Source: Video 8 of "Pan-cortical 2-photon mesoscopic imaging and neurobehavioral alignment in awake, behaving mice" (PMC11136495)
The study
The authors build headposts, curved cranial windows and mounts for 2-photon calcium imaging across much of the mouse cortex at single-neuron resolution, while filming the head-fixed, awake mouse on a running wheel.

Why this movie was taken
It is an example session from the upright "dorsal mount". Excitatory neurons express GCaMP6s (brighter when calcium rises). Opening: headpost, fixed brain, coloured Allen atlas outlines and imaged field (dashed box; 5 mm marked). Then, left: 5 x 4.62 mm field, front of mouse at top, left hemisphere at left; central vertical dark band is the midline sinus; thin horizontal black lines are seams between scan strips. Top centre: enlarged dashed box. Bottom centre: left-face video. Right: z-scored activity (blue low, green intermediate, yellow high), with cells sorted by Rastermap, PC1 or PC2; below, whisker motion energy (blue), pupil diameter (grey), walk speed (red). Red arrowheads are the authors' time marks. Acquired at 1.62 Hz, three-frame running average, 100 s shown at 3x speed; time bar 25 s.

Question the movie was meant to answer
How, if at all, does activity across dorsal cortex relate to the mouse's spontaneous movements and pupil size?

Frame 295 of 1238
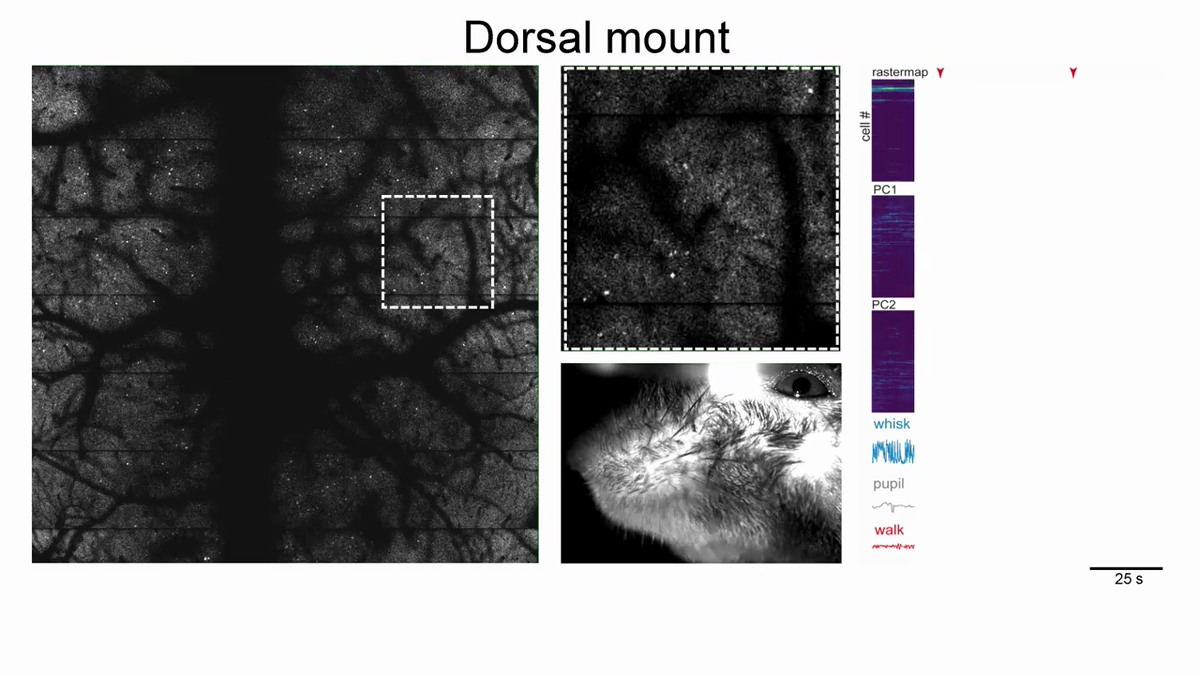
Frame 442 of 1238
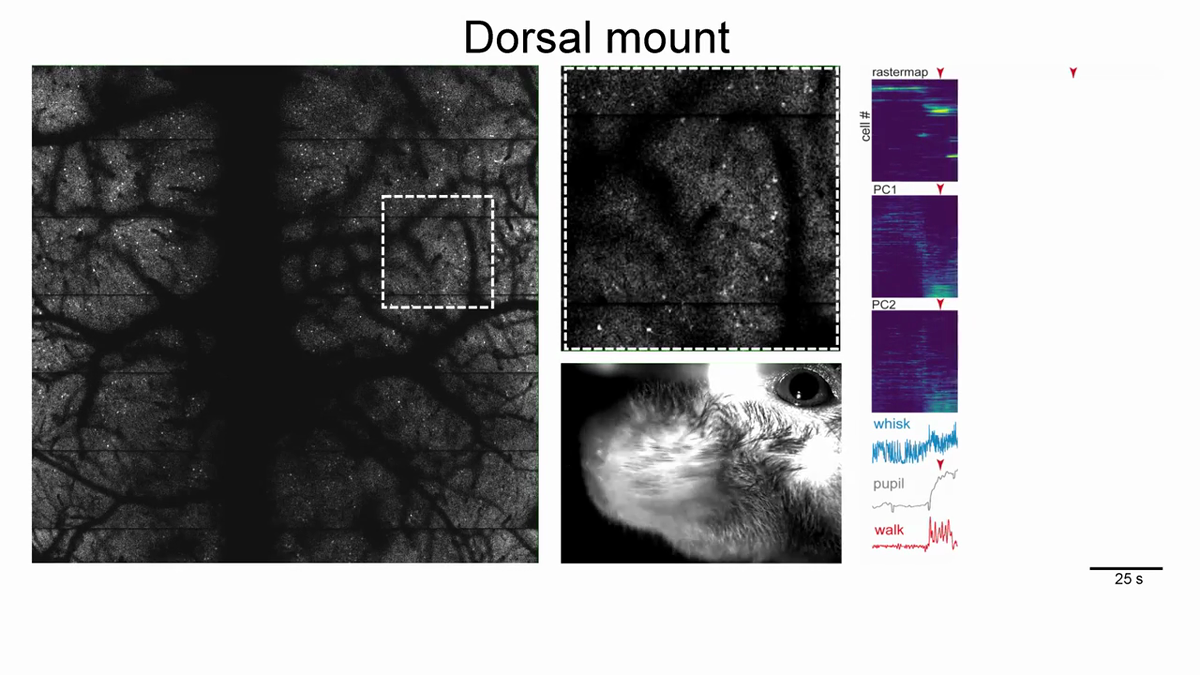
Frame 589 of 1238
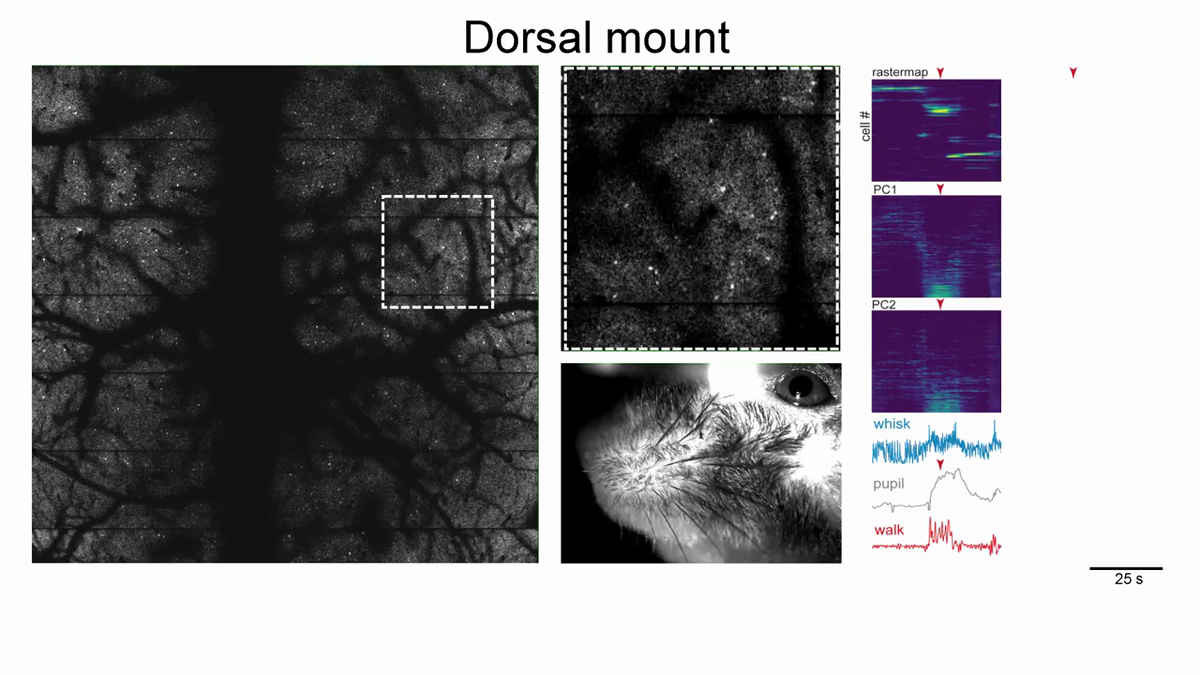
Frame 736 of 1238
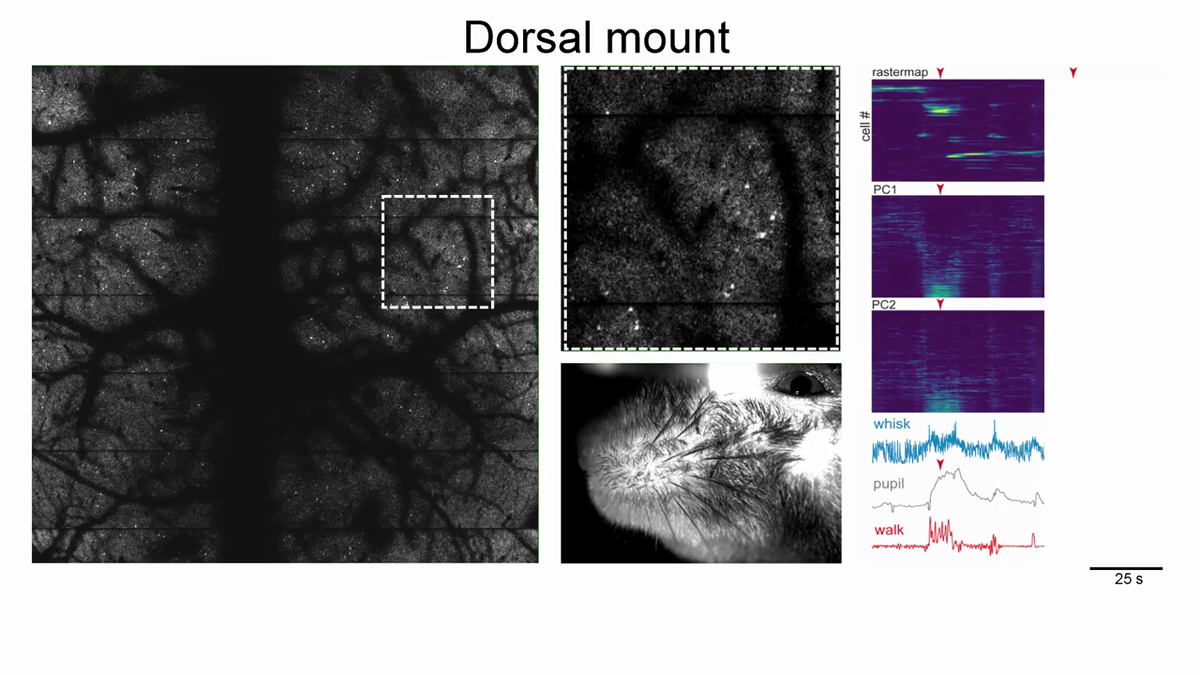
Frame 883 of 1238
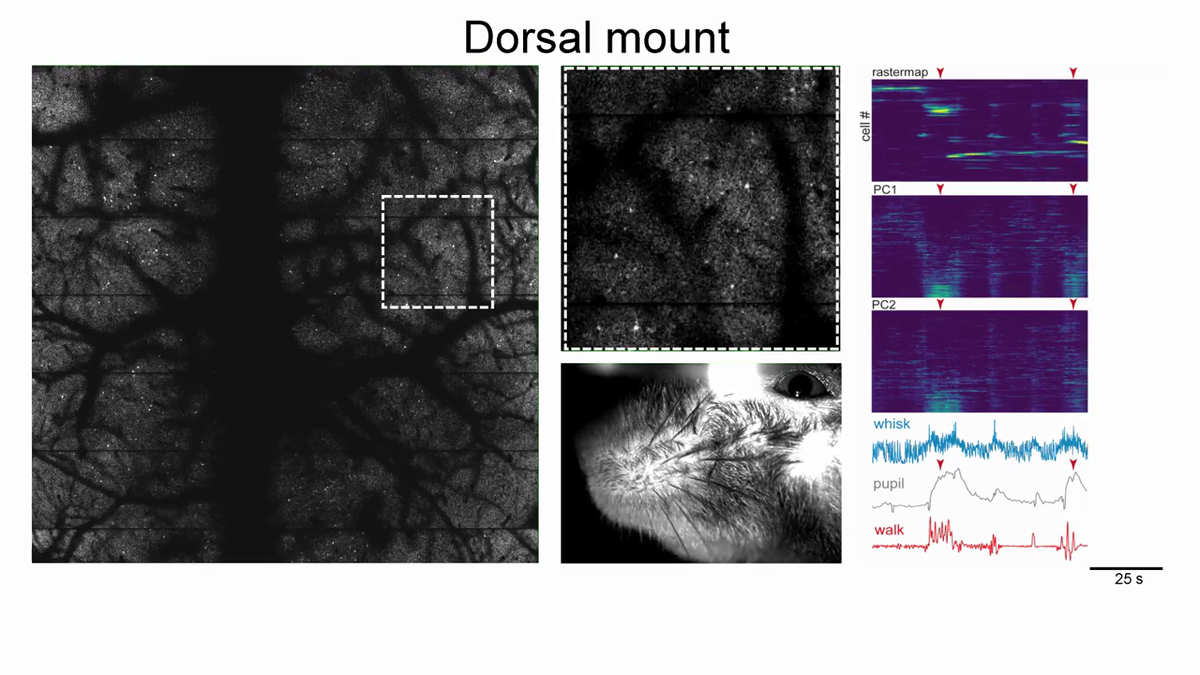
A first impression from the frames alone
Long-lasting ensembles divide the session into three epochs that change only at the two strong walking bouts. One narrow group fires from the start to about 18 s. A second starts at about 26 s and continues, often faintly, into the 60s. A third starts at about 68 s and weakens to the end. The handovers fall at the two bouts with large dilation. The brief movements near 42 and 56 s do not replace the second group, although it fluctuates around them. Walking moved the PC1 axis reversibly, but these groups do not go back. A strong movement or arousal event may reset a persistent network or postural configuration (inference). Rastermap groups slow signals, and small focus or posture steps at strong walks could produce the same pattern. There are only two boundaries.

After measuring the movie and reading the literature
Three lasting cell groups not borne out
Two bright bands in the sorted activity display begin around two walking bouts, but they are relays of rows that are each active for only 3 to 18 seconds, and whether walking resets anything cannot be tested with two bouts.

The tests that would settle a reset, namely cross-validated sorting, unsmoothed single-cell traces and many bouts, cannot be run on this movie. It has one clip and two strong bouts.

When the mouse walks and then rests, do new lasting groups of cortical cells take over? The sorted raster suggests it. The opening band ends at 16-18 s as the first walk begins; a second starts at 25-26 s late in that walk, a third near 68 s at the other strong walk. Those timings hold for 2 of 2 bouts.

'Three persistent ensembles' does not hold. The second and third bands drift steadily through the sort, and in 22 of 22 measured rows activity stays above half-peak for under 18 s. They are relays. The second band fades around the small 42 s movement and lingers past the second bout.

In the images, quiet frames across the second boundary are about as similar (-0.025, -0.027) as equally spaced frames within the middle epoch (-0.019, -0.026). The opening rest is distinct, but lies at the clip's edge. Image spots following the second and third bands do not exceed time-shifted chance; walking spots do, 177 against a maximum of 55. Injected cells show the limit: a turnover of hundreds would change similarity, one of 50 would hardly show. Narrow groups are not excluded. Lateral movement is an unlikely cause.

Can sorting unrelated cells do this? In simulations with my own sorter, drifting bands appeared in 30 of 30 runs, and one began near the end of the first walk in 12 of 15 runs with bouts, against 1 of 15 without. But bands began near both bouts in only 2 of 15, and the movie's rows often last longer than simulated ones. Sorting explains drifting bands and the first onset; it does not readily explain the pair. Genuinely slow resting activity probably contributes. This is inference.

Elsewhere, an opening rest band ends at the first walk in Video 10, but the handover is absent, 0 of 1. The source paper plots the same slanted bands in longer sessions, with z-correction on and off; by eye several end at walks, others begin long after. The passages read do not discuss a reset. The Rastermap paper already reports resting and running subsets active for up to tens of seconds.

Verdict: onset times are real, the bands' kind is already plotted, and persistence and reset are unsupported. Whether walks cut off slow resting sequences remains open.

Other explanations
1. Real slow activity at rest that strong walks interrupt (about 30%). For: long row durations (8 of 22 above 9.3 s); null gives the pair in only 2 of 15 runs; opening epoch ends at the first walk in 2 of 2 clips; by eye, some slow bands in the paper's long sessions end at walks, z-correction off and on. Against: there, several bands start a minute or more after a walk, and one ends without one; all come from the same kind of sort.
2. Arousal or walking resets a persistent network (about 10%). For: onsets at 2 of 2 strong bouts; a narrow turnover escapes the image test. Against: rows are brief, band 2 fades at a small movement and outlasts bout 2, no excess image change at boundary 2.
3. Focus or position step (about 2%). Against: shifts under about 0.1 pixel, template R2 at most 0.002, similar bands with z-correction on. Axial steps affecting single cells are untested.
4. Posture: face looks similar before and after bouts by eye; body not filmed, untested.
5. Clip-edge, bleaching or z-score effect on the opening band: not excluded; resting whole-field brightness varies non-monotonically.

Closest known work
Nearest: PMC11706777 (opened by passages), the Rastermap paper: two-photon recording of mouse sensorimotor cortex; sorted spontaneous patterns lasting up to tens of seconds, in running and sitting classes, with different subsets active at different times. Same: resting and running subsets, slow sorted bands. Differs: no statement in the passages read that walks end or replace resting subsets. That is all that would be new, and it is not shown here.
PMC6458908 (opened by passages): single-cell rates vary over tens of seconds to minutes and follow pupil; electrophysiology, no handover.
PMC11136495 (source, opened): plots this kind of band.
Abstracts only: PMC10312261, PMC11076042.

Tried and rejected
Shift, stability and defocus tests: no step. Block structure: block-like middle and late epochs only in Rastermap; PC1 reversible. Band-matched peaks. First null simulation (6 runs, judged by eye) replaced by a counted one (30 runs), which weakened my earlier 'artefact' verdict: both onsets in 2 of 15 runs. Injection test showed the image test cannot exclude narrow groups. True Rastermap package unavailable; figure files not readable by script, so long-session bands are by eye. Searches for a walk-triggered reset and sorting-induced sequences: no direct match in titles and abstracts.

